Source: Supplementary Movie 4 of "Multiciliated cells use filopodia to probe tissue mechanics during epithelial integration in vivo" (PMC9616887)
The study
The authors film multiciliated cell (MCC) precursors in living Xenopus laevis embryos as they move from the basal layer into the overlying epithelium of mucus-producing goblet cells, and ask how they interact with that tissue, especially with its vertices, the points where several goblet cells meet.

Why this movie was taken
LSR (angulin-1) is a structural protein of epithelial vertices. Here it is expressed in the MCC itself, to follow it at a protrusion (filopodium) of the integrating cell. Both markers are driven by the MCC-specific α-tubulin promoter: LifeAct-RFP, labelling F-actin (shown green), and LSR-GFP (shown magenta); overlap looks white. The colours are pseudo-colours. No knockdown or drug is stated. Single-panel confocal close-up; the paper does not state the viewing plane for this movie. Five frames, with the printed clock running from 0 to 2 min. Scale bar 2 µm.

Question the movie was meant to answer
Where is the MCC's own LSR relative to the F-actin of its protrusions, and does this change over time?

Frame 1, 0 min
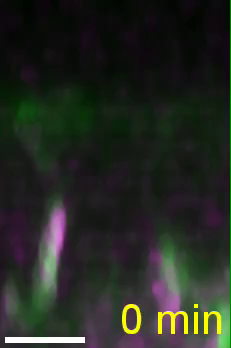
The multiciliated cell (MCC) precursor is probing its way up between the goblet cells of the Xenopus skin. MCCs are born in the basal layer and must wedge into a sealed epithelium, and other work shows that they anchor at vertices where several goblet cells meet before inserting (PMC12274442). Filopodia, thin protrusions built on bundled F-actin, are good candidates for sensing and gripping those sites. Angulins such as LSR (angulin-1) are transmembrane proteins that, in other epithelia, mark tricellular corners and recruit tricellulin (PMC4378975). Because the α-tubulin promoter restricts both reporters to MCCs, the LSR seen here is made by the MCC, though as a tagged extra supply on top of its natural LSR. The movie asks whether it is placed on the protrusion before a junction forms.

At this moment the cell has at least two protrusions out, rising from a body at the brighter end of the field. The background grain is stretched along the protrusion, so this is probably a side view in which depth blur lengthens structures. The better resolved protrusion is a slender finger roughly 2.5 µm long, with LSR concentrated in its outer half and LifeAct dominating nearer the base, the two overlapping between. In its neighbour, LSR lies along one flank of the actin instead. LSR is therefore already enriched unevenly. A faint LifeAct-channel band crosses the whole field beyond the finger; it is probably tissue background near the outer surface of the goblet layer. No vertex is labelled, so contact cannot be judged.

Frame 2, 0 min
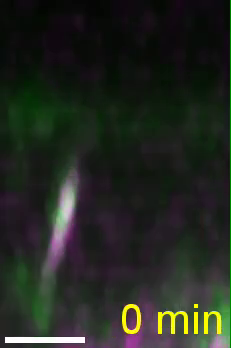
The MCC is extending its better resolved filopodium: the tip has advanced about 0.9 µm while a thin, dimmer LifeAct-positive stalk still links it to the base. Five frames over 2 min suggest roughly 30 s between them, so this is nearly 2 µm/min, a pace compatible with actin polymerising at the tip (filopodia of cultured HeLa cells grow at about 4 µm/min, PMC6689027), though tilting into the focal plane could add apparent length.

F-actin and LSR have also changed their relation. LifeAct now overlaps LSR strongly in the outer part, while the LSR-dominated stretch lies behind it, closer to the base. LSR therefore stays on the filopodium as it grows, but the earlier order, LSR outside and actin inside, was not a fixed tip domain. LSR may be moving within the membrane while the actin bundle is rebuilt, but if the channels were recorded in sequence, motion between them could mimic part of this shift.

The neighbouring protrusion has retracted or left focus in both channels. The LSR that remains on that side lies deeper and more than 1 µm from its old base, so it cannot be assigned to that protrusion.

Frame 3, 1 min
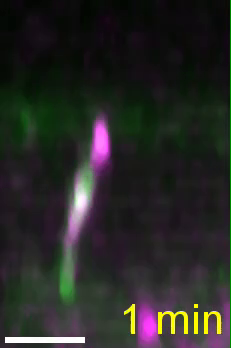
The MCC has pushed its filopodium to its longest reach so far and now carries a dense LSR cluster at the far end. The tip has advanced another 1.5 µm, about 3 µm/min, faster than in the previous interval. The cluster is about 1.3 µm long, partly from depth blur, and the bright F-actin ends just behind it, with the overlap zone still midway along and a LifeAct-positive stalk at the base. F-actin does not seem to be absent from the tip: after a dip at the neck, a weak LifeAct signal, a little under half that of the shaft, lies within the cluster. A separate LSR patch deeper in the field carries much less LifeAct-channel signal for its LSR, so spill-over between channels is unlikely to explain all of it. LSR is therefore in two pools, one on the thick actin shaft and one at a tip where F-actin is sparse.

About 30 s is too short for new synthesis to explain the cluster. Existing LSR probably reached the tip by membrane diffusion and capture, by transport along actin, or in a vesicle. Capture at a goblet-cell contact would be the most interesting cause, and the tip now lies at the level of the faint band, but no vertex is labelled. A faint trace already led toward this site, so a tip entering focus could also contribute.

The brightest stretch of the actin shaft moved only about 0.4 µm while the stalk's lower end shifted outward, suggesting the filopodium also moved or tilted. The deeper LSR patch is bright and poor in LifeAct, and lies to one side of where the neighbouring protrusion stood.

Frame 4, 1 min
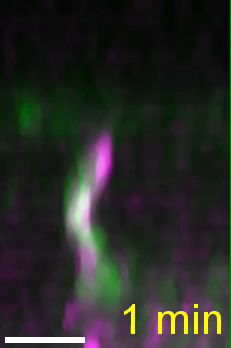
The MCC's filopodium has bent rather than lengthened. The nearly straight process now kinks midway, and its base has swung about 1 µm sideways into a broader LifeAct-positive root, while the LSR-rich tip has dropped back only about 0.4 µm. A tip held more firmly than the base would produce this, with the actin bundle buckling as the cell body moves or pushes. Partial retraction, or a new root entering focus, could look similar, so anchoring remains a guess.

The LSR cluster has kept its place at the tip through the bend and for a second frame, which makes a chance motion artefact less likely. The weak LifeAct signal at the tip is no stronger than before, but it now runs mainly up one flank of the cluster instead of being centred in it, and it falls off before the outermost LSR. The overlap zone persists at the kink with both signals near their earlier brightness, so the bundle bends without visible breakage or loss. Below it, LSR and LifeAct run side by side, and more patchy LSR appears around the root, possibly a membrane reserve. The bright deeper LSR patch of the previous frame is gone from its place, so it was short-lived or moved out of focus.

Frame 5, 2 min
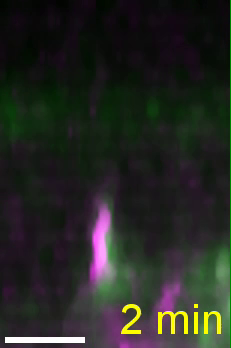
The MCC has pulled its filopodium back: the tip now sits about 1.7 µm nearer the cell body, almost at its starting height. That is a retreat of roughly 3.5 µm/min, about twice the average shrinkage of filopodia in cultured HeLa cells (PMC6689027). The thick actin of the kink is gone, and peak LifeAct is about a third lower. F-actin has not disappeared, however: LifeAct still runs the length of the process at close to its level at the start of the movie, and spreads into a patch at the base. Actin disassembly, perhaps with rearward pulling, would explain this, although a tip tilting out of focus could add to it.

LSR now forms one bright rod about 2 µm long, with the tip and shaft pools no longer separate. They may have gathered as the membrane shortened, but the process now carries roughly half its earlier total LSR, so some has left it or left focus. What remains is denser relative to F-actin and on the opposite flank from the one the tip cluster occupied before. LSR thus persists through extension, bending and retraction while its position relative to F-actin keeps changing. Any grip at the tip was therefore probably transient, which weakens the anchoring idea. A faint LSR wisp still points toward the former tip, possibly a thin retraction fibre. Nearby, a short LSR-rich process now stands out, perhaps a new probe.

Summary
A multiciliated cell (MCC) precursor must enter a sealed layer of goblet cells, and it sends out actin-based filopodia, probably to probe for entry sites. This one took LSR, a vertex protein it was made to express in tagged form, out on a filopodium through a full cycle of extension and retraction. At 0 min LSR lay mainly in the outer half of the finger, with F-actin toward the base. In the next frame the filopodium had lengthened by about 0.9 µm and the two overlapped strongly in its outer part. By the first 1 min frame the tip was about 2.5 µm beyond its starting position and carried a dense LSR cluster with only weak LifeAct, with a mixed zone midway and an F-actin stalk below. The process then bent while the cluster stayed at its tip. At 2 min it had withdrawn by about 1.7 µm, almost to its starting height. Its LifeAct had fallen back to about the starting level, and LSR remained as a bright rod, though with roughly half the total of the previous frame. Actin turnover probably drives this cycle. Whether the tip touched a goblet-cell vertex cannot be seen.

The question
The movie answers this partly. The MCC's LSR is on its better resolved filopodium in all five frames, and its relation to F-actin changes within tens of seconds. It is enriched distally with partial overlap in the first frame, overlaps F-actin strongly in the second, and in the third splits into a shaft pool on thick F-actin and a tip pool where F-actin is sparse. The tip pool persists beside weak actin in the fourth. In the fifth, LSR is denser relative to an actin core that still runs along the process. The distal cluster is clearest in the two 1 min frames. How LSR gets there, and whether vertex contact matters, remain open: this is one well-resolved filopodium at coarse time steps, with no vertex marker. The LSR is also supplied in excess, and the study's companion movie of the same reporter pair is titled as showing that extra LSR induces ectopic filopodia, so the protrusion itself may not be typical.

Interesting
First, LSR and F-actin often lie side by side: in the first frame LSR takes opposite flanks on the two protrusions, and on the main filopodium it changes flank between the bend and the retraction. A constant channel offset would not explain that, although motion between channels could. LSR may occupy membrane patches away from the actin bundle. Confidence is moderate; simultaneous two-channel super-resolution imaging with a neutral membrane marker would test it.

Second, LSR becomes most concentrated relative to LifeAct at the extended tip and again during retraction, so its clustering may not scale with the amount of F-actin beneath it. The movie does not show clustering without actin, because weak LifeAct is present in both places. Confidence is low, since the brightest LSR is clipped, some signal may cross between channels, and shortening membrane or focus change could concentrate LSR. Acute actin depolymerisation, plus FRAP of the cluster, would separate stable clustering from exchange.

Third, the tip stops advancing within a faint LifeAct-channel band that stays at the same level throughout and crosses the field even where there is no filopodium. It is therefore not made by this protrusion, and darker background beyond it suggests the outer edge of the tissue. This could mark a surface that halts or captures the filopodium, or coincide by chance. Confidence is low; labelling goblet-cell vertices and membranes separately, with faster volumetric imaging, would show whether stopping coincides with contact.

